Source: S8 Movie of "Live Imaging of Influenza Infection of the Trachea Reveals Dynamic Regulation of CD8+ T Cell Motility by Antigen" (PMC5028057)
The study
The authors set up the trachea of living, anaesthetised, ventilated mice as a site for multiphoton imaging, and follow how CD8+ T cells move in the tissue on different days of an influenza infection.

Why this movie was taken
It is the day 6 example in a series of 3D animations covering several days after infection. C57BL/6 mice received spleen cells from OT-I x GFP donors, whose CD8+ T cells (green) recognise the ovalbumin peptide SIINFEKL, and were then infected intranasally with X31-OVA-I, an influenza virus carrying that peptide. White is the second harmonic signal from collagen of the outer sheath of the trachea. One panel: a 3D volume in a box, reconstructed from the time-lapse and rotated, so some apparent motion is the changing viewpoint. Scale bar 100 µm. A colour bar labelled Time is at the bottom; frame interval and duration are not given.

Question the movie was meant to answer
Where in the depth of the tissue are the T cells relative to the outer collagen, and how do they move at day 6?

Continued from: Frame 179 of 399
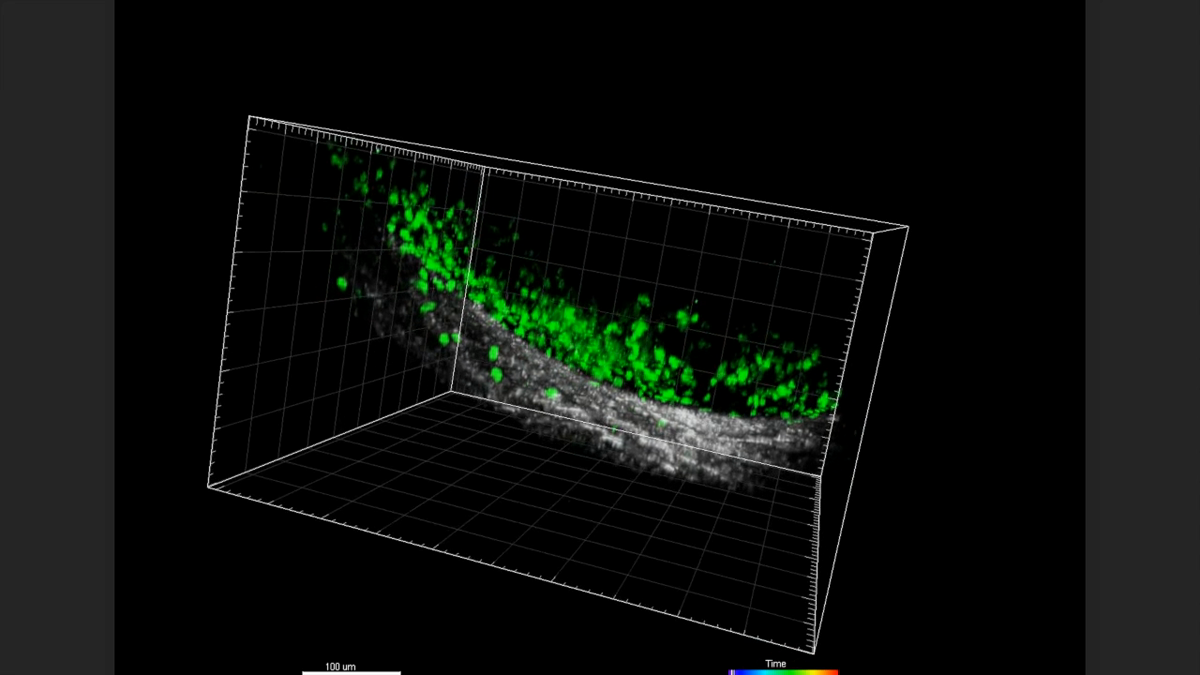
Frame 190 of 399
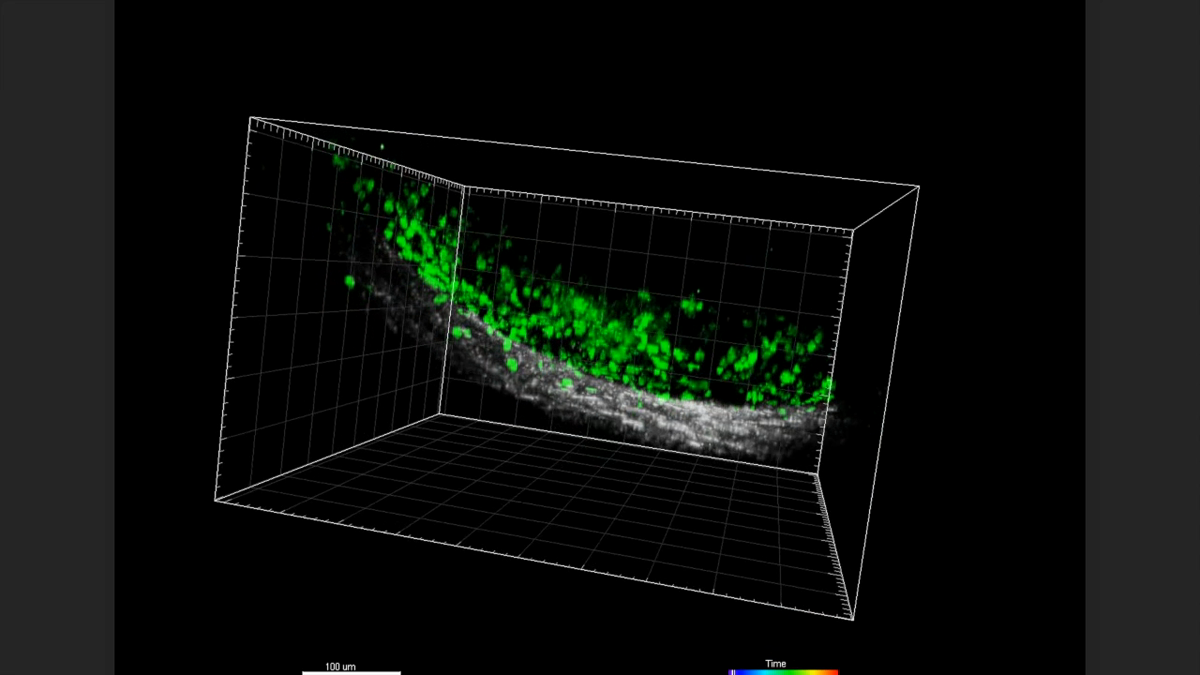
The OT-I effectors keep their separation from the outer collagen. No further time step occurs here, so the changes are those of a turning tissue and motility remains almost untested. As the turn foreshortens the sheath into a narrower band, the main T cell population does not narrow with it. It stays several cells deep on the concave side and opens into looser clusters, with paler cells extending away from the collagen. The depth of this population is therefore probably real, with effectors spread through the mucosa rather than pressed into a sheet against the sheath. That could put different cells within reach of lamina propria vessels and infected epithelium, but neither is labelled here.

The few rounded cells over the sheath now sit closer to its inner border, some almost touching the main layer, which supports an inner-margin position for most of them. One isolated cell still appears over the outer fringe, although the tilt could place it there. The sparse gap before the far-end group persists, favouring a true local difference in T cell density.

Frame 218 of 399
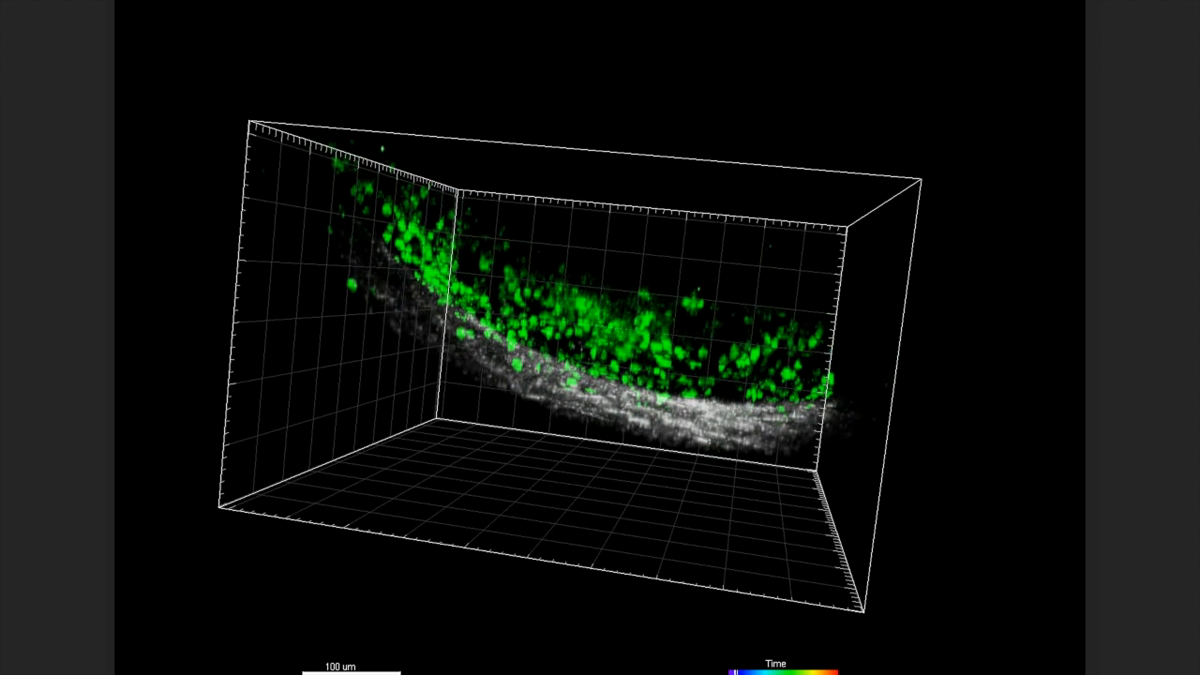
The OT-I effectors keep the same layered position, mostly inward of the outer collagen. No new time step is shown here, so the unchanged pattern says nothing about patrolling or arrest. The tissue turns slightly past its earlier angle and partly back, and the main clusters, sparse gap and isolated bright body all keep their arrangement.

In the most side-on views, discrete rounded T cells line the collagen's inner border, while its outer strands stay almost cell-free. A few paler GFP+ bodies still lie across the inner part of the sheath, and they spread back over it as the tilt returns. That behaviour fits cells at the inner margin projected onto the collagen, with perhaps one or two truly within it.

Further in, the effectors blur into a paler cluster, probably because depth degrades signal. The population spans very roughly 100 µm; residual tilt and wall curvature may inflate that, so lamina propria and epithelium cannot be separated here.

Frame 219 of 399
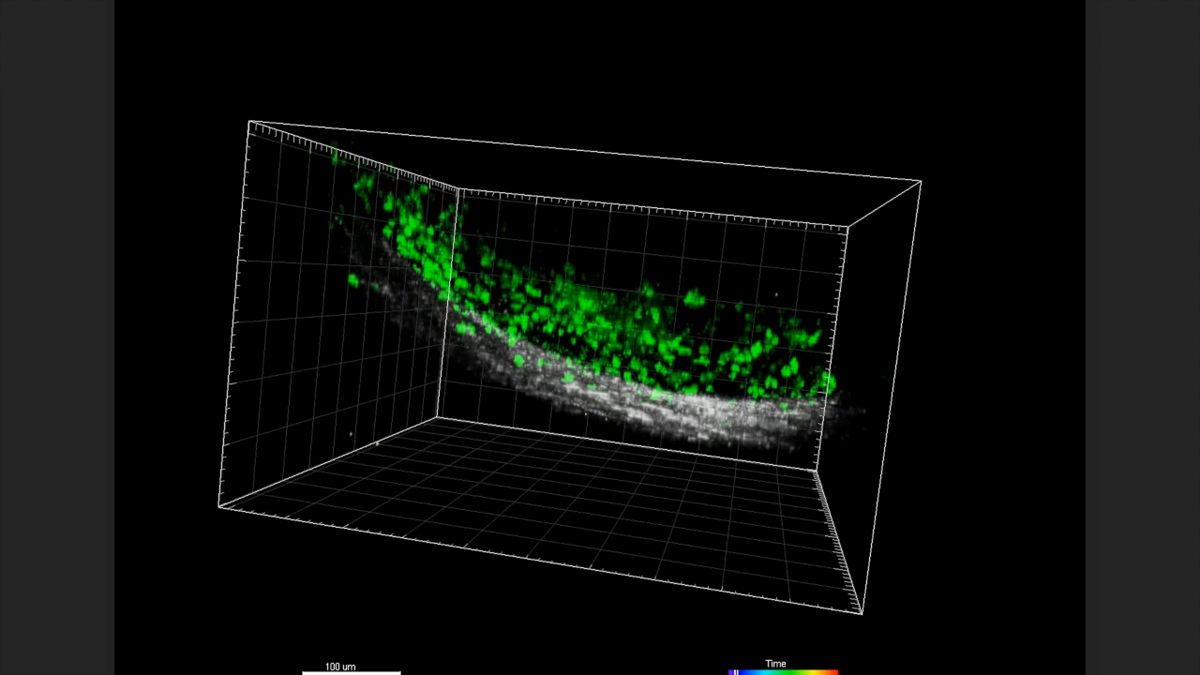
The OT-I population takes its second step in time, and with the viewpoint almost unchanged the change is now easy to see: most cells reappear in place and a minority rearrange. Within the mucosal layer, part of the pale cluster breaks up, gaps open between bright bodies, and some bodies in the dense group appear or vanish. Effectors moving through lamina propria or epithelium could do this, but crowding in side view prevents matching most of the changed cells, so speed and direction remain unknown. In a face-on view of the same recording, about seven in ten T cell positions are still occupied within about 6 µm after this step, against about two in ten expected by chance, so stasis over one step is the commoner behaviour.

The few T cells over the inner sheath keep their spacing and shift together by only a few micrometres, as does an isolated cluster on the lumenal side, which looks like slight tissue drift. Those cells are probably slow or held over this step. Breathing or a small focus shift could also change the deep pattern.

Some of the palest, innermost signal has vanished, so my rough 100 µm depth is less secure.

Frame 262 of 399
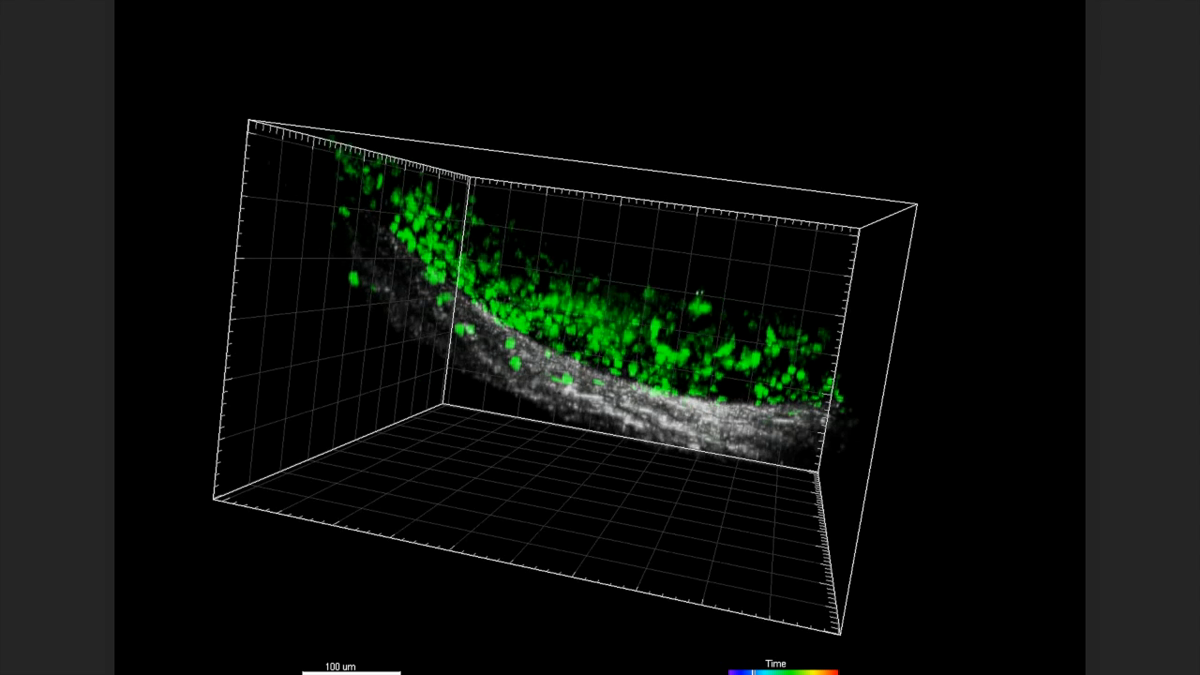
The OT-I effectors now separate into two motility patterns, and the time marker has moved far enough to compare them, from near the start to roughly a quarter of the bar. Within the mucosal layer itself, many cells hold their places while a mobile minority opens and closes gaps and joins or leaves small groups at the far end; the layer as a whole stays inward of the collagen. In a face-on view of the same recording, nearly half of the resolved T cells can be followed through these steps without leaving a circle of about 10 µm, far more than chance, and crowding makes that a low estimate. This fits some effectors held or slowly scanning next to others that search, although antigen is unlabelled and the slight tilt adds to the apparent change here. In other work in influenza-infected lung, day 6 CD8+ T cells were also slower and more confined than at day 8 (PMC3606384).

Several T cells over the sheath hold their spacing, including two neighbouring pairs, and the isolated cluster on the lumenal side also stays put. They are probably confined or arrested; one sheath body looks more elongated now, so it may still be probing.

The deep pale cluster I described as breaking up remains recognisable, so that earlier change was probably partly imaging variation. I see no sustained traffic across the sheath.

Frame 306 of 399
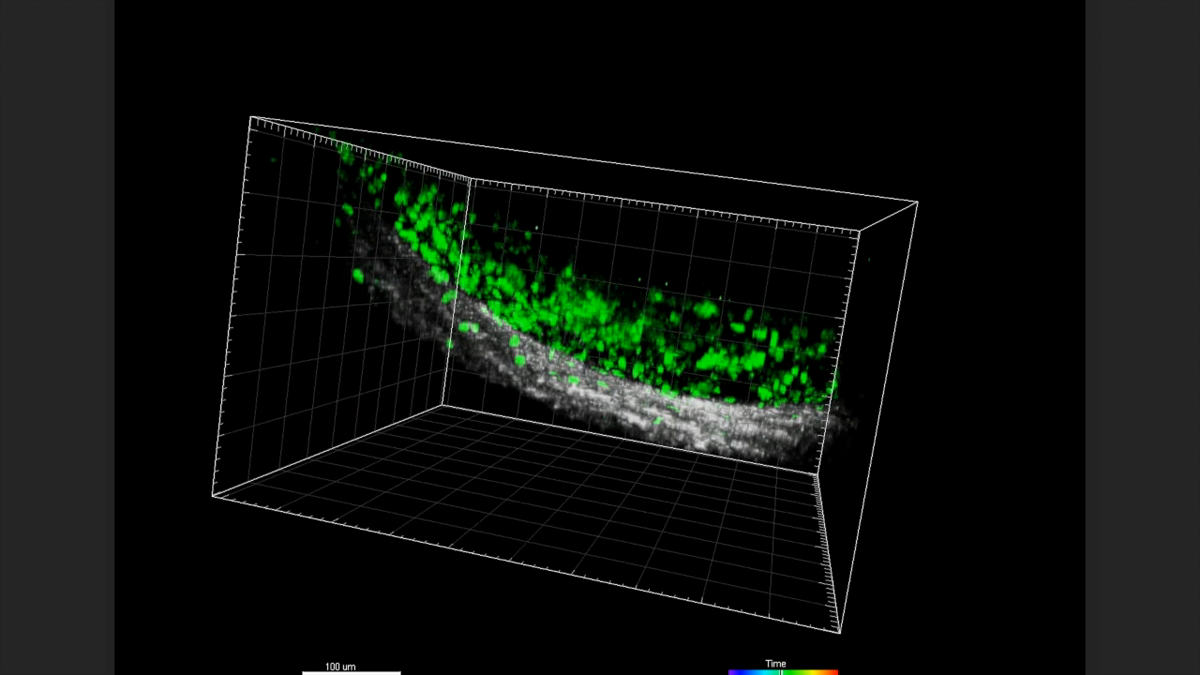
The OT-I layer holds its place inward of the sheath as the time marker nears the middle of its bar, with little further tilt, and most cells in it hold their places too. Along the collagen's inner border and in the dense group at the curved end, the same rounded T cells recur at each step. Deeper and toward the far end, a more mobile set rearranges: upright groups give way to a lengthwise row that forms partway through and then persists, while the space between it and the dense pale cluster opens. Persistence makes flicker an unlikely explanation. Effectors probably made short moves and then lingered together, perhaps where infected cells present SIINFEKL, but antigen is unlabelled and merging bodies prevent tracking.

Over the sheath, both neighbouring pairs and the isolated outer cell still hold their spacing, so confinement or arrest there looks sustained. The elongated sheath body becomes smaller and fainter, consistent with a shape change or partial departure from view. At the last step one small, compact GFP+ body appears near the first pair where none was before, and fainter spots appear among the fibres; a single step is too brief to call either an entry.

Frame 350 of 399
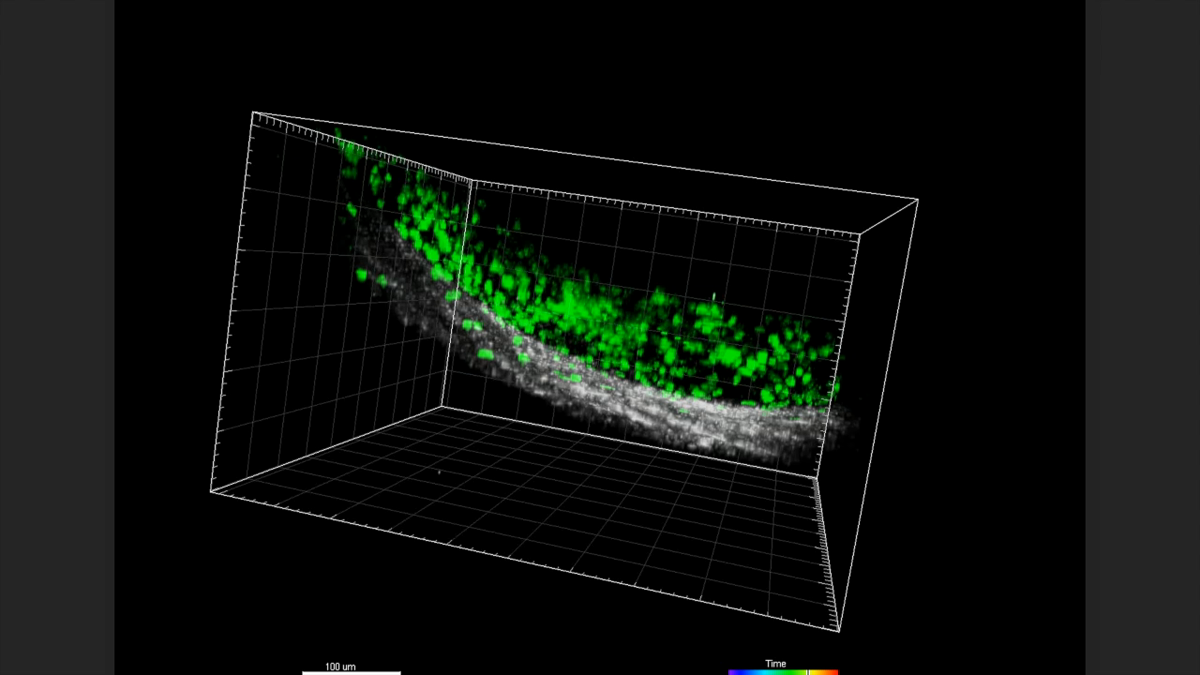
One OT-I effector seen over the sheath is crawling, the clearest individual migration so far in this view. As the time marker goes from about half to three-quarters, the compact body that had just appeared advances step by step roughly lengthwise along the collagen, about 35 µm in projection, passing a neighbouring pair that hardly shifts. It grows brighter and elongates on the way, as expected for amoeboid T cell movement. Tissue drift would have carried its neighbours too. Its path runs parallel to the sheath, probably at or just inside its inner margin, since nearby cells that overlap the collagen here lie about 15 to 25 µm inward of the brightest fibres. It may be following fibre tracks, as T cells do later after influenza in the lung (PMC3606384), but no speed can be given without a frame interval.

My earlier view that the cells over the sheath are mostly confined still holds for both pairs and the outer cell, but at least one neighbour travels. The elongated sheath body lengthens again, so it had probably changed shape rather than left.

In the mucosa, the layer keeps its depth, with most cells in place and a mobile minority regrouping. The lengthwise row persists in altered form, consistent with lingering, perhaps at infected targets. The late spots among the fibres did not develop into clear cells there, so entry into the sheath remains unsupported.

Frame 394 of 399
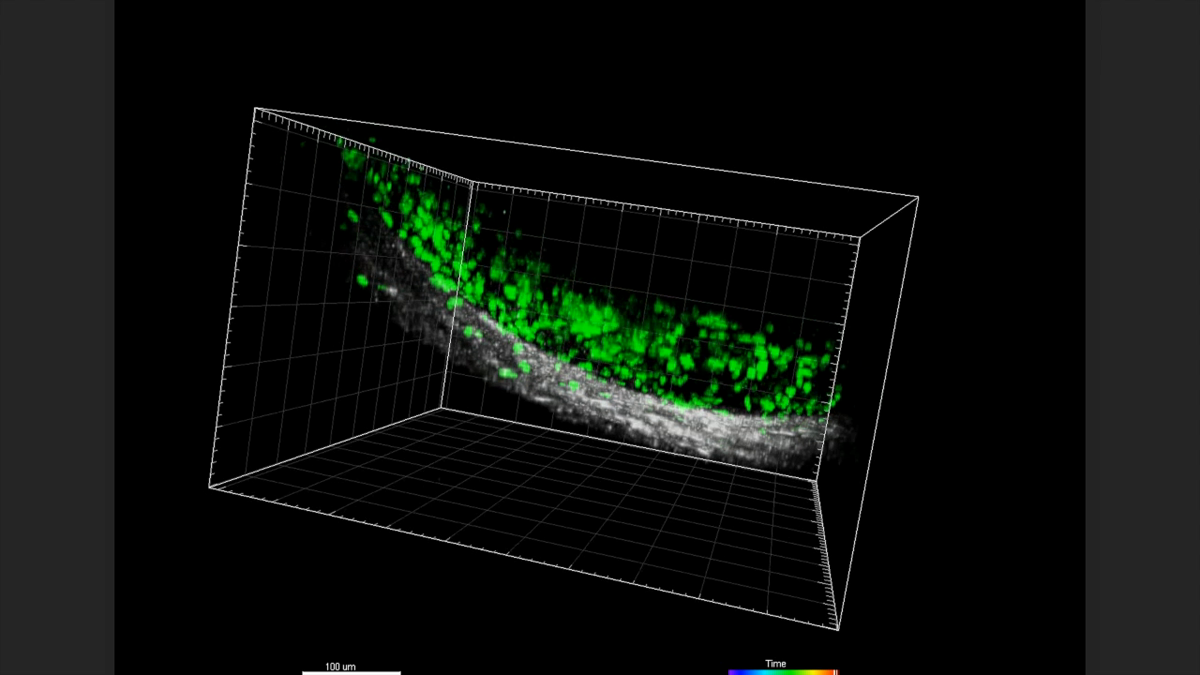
The crawling OT-I effector keeps going the same way as the time marker nears its end. It covers roughly another 20 to 25 µm relative to nearby cells, with a pause of a few steps between advances, and is still advancing as it nears the second neighbouring pair at the last step. That pair, the first pair and the outer cell shift only slightly with the tissue, so drift cannot explain the travel. Sustained direction could reflect guidance along collagen or a chemokine cue; one cell cannot tell them apart.

In the mucosa, the lengthwise row at the far end breaks up. Its cells briefly gather into a tight clump, then spread into separate bodies, while another row appears deeper. My reading of that row as cells lingering at infected targets is therefore weaker; brief contacts during local search fit better, though merging bodies still prevent tracking. These movers remain a minority: cells along the inner border of the collagen and in the dense curved-end group mostly keep their places, and in a face-on view of the same recording about half of the resolved T cells stay within about 10 µm through this quarter of the time bar. The dense pale cluster persists, and may hold cells retained by antigen.

Over the whole recording, most effectors remain inward of the outer collagen, with no visible mass traffic across it. Mixed motility is clear, its cause is not.

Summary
In influenza infection, effector CD8+ T cells leave the blood and search the airway mucosa for cells presenting viral peptide. By this day 6 recording, a large OT-I population is already in the trachea. No frame interval is given, so I use frame numbers and the time bar.

From frame 51 to about 218 the tissue is mainly rotated, with a single time step hidden near frame 171. The face-on view mixes depths (51). The turn then gathers most effectors into a layer several cells thick, on the concave and probably lumenal side of the collagen (131–190), leaving a few cells that still overlap the sheath.

Time then advances, from near the start of the bar (219) to near its end (394). Most resolvable T cells hold their places while a mobile minority regroups, and the layer holds its depth. A lengthwise row forms by frame 306 and breaks up by 394, suggesting brief contacts rather than lasting arrest there. Over the sheath, two pairs and an outer cell barely move, but another cell crawls roughly 55–60 µm lengthwise along the collagen (306–394) and is still advancing at the end.

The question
The movie answers the depth part fairly clearly and the movement part partly. Nearly all OT-I cells lie inward of the outer collagen: comparing the rotated views of the first moment, cells overlying collagen stand a median of about 40–50 µm inside the brightest fibres, some up to nearly 100 µm, and almost none outside. Most cells that seem to lie in the sheath in side view are at its inner margin, about 15–25 µm inside the brightest fibres; perhaps one or a few are within it. Lamina propria and epithelium are unlabelled, so the layer within the mucosa is not settled, though a day 7 reconstruction from the same study (S1 Movie) shows labelled vessels between the sheath and most T cells.

Movement is mixed (219–394). In the face-on view of the same recording (S2 Movie), about half of the resolved cells stay within about 10 µm over each quarter of the time bar, a low estimate because crowding breaks tracks; others migrate, some along curved paths. No mass traffic crosses the sheath, and without a frame interval no speeds follow. This movie alone cannot show whether day 6 behaviour differs from other days; in influenza-infected lung, day 6 cells were slower and more confined than day 8 cells (PMC3606384).

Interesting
1. Stationary and crawling T cells coexist side by side, including one cell that travels along the sheath past still neighbours. Collagen may guide crawling while other cells are held. I am sure of the contrast, but guidance rests on one cell, probably at the sheath's inner margin. Tracking many cells in 3D against local fibre angle, with integrin or chemokine-receptor blockade, would test it.

2. The population is uneven: a dense, pale cluster persists (219–394), and a sparse gap stays through the turn (179–218). Antigen or vessel exits could retain cells, while cartilage or a gland could exclude them. The unevenness is fairly certain, its cause unknown, and depth blur may exaggerate the cluster. Imaging a reporter virus and labelled vessels, with non-specific T cells as a control, would separate these.

3. The T cell layer ends sharply at the collagen but is ragged inward (166, 394). Dense matrix may limit outward spread, or inner cues may hold the cells. I am fairly sure of the boundary and unsure of the mechanism. Co-transferred non-specific T cells, local collagenase and epithelial labelling could distinguish these.

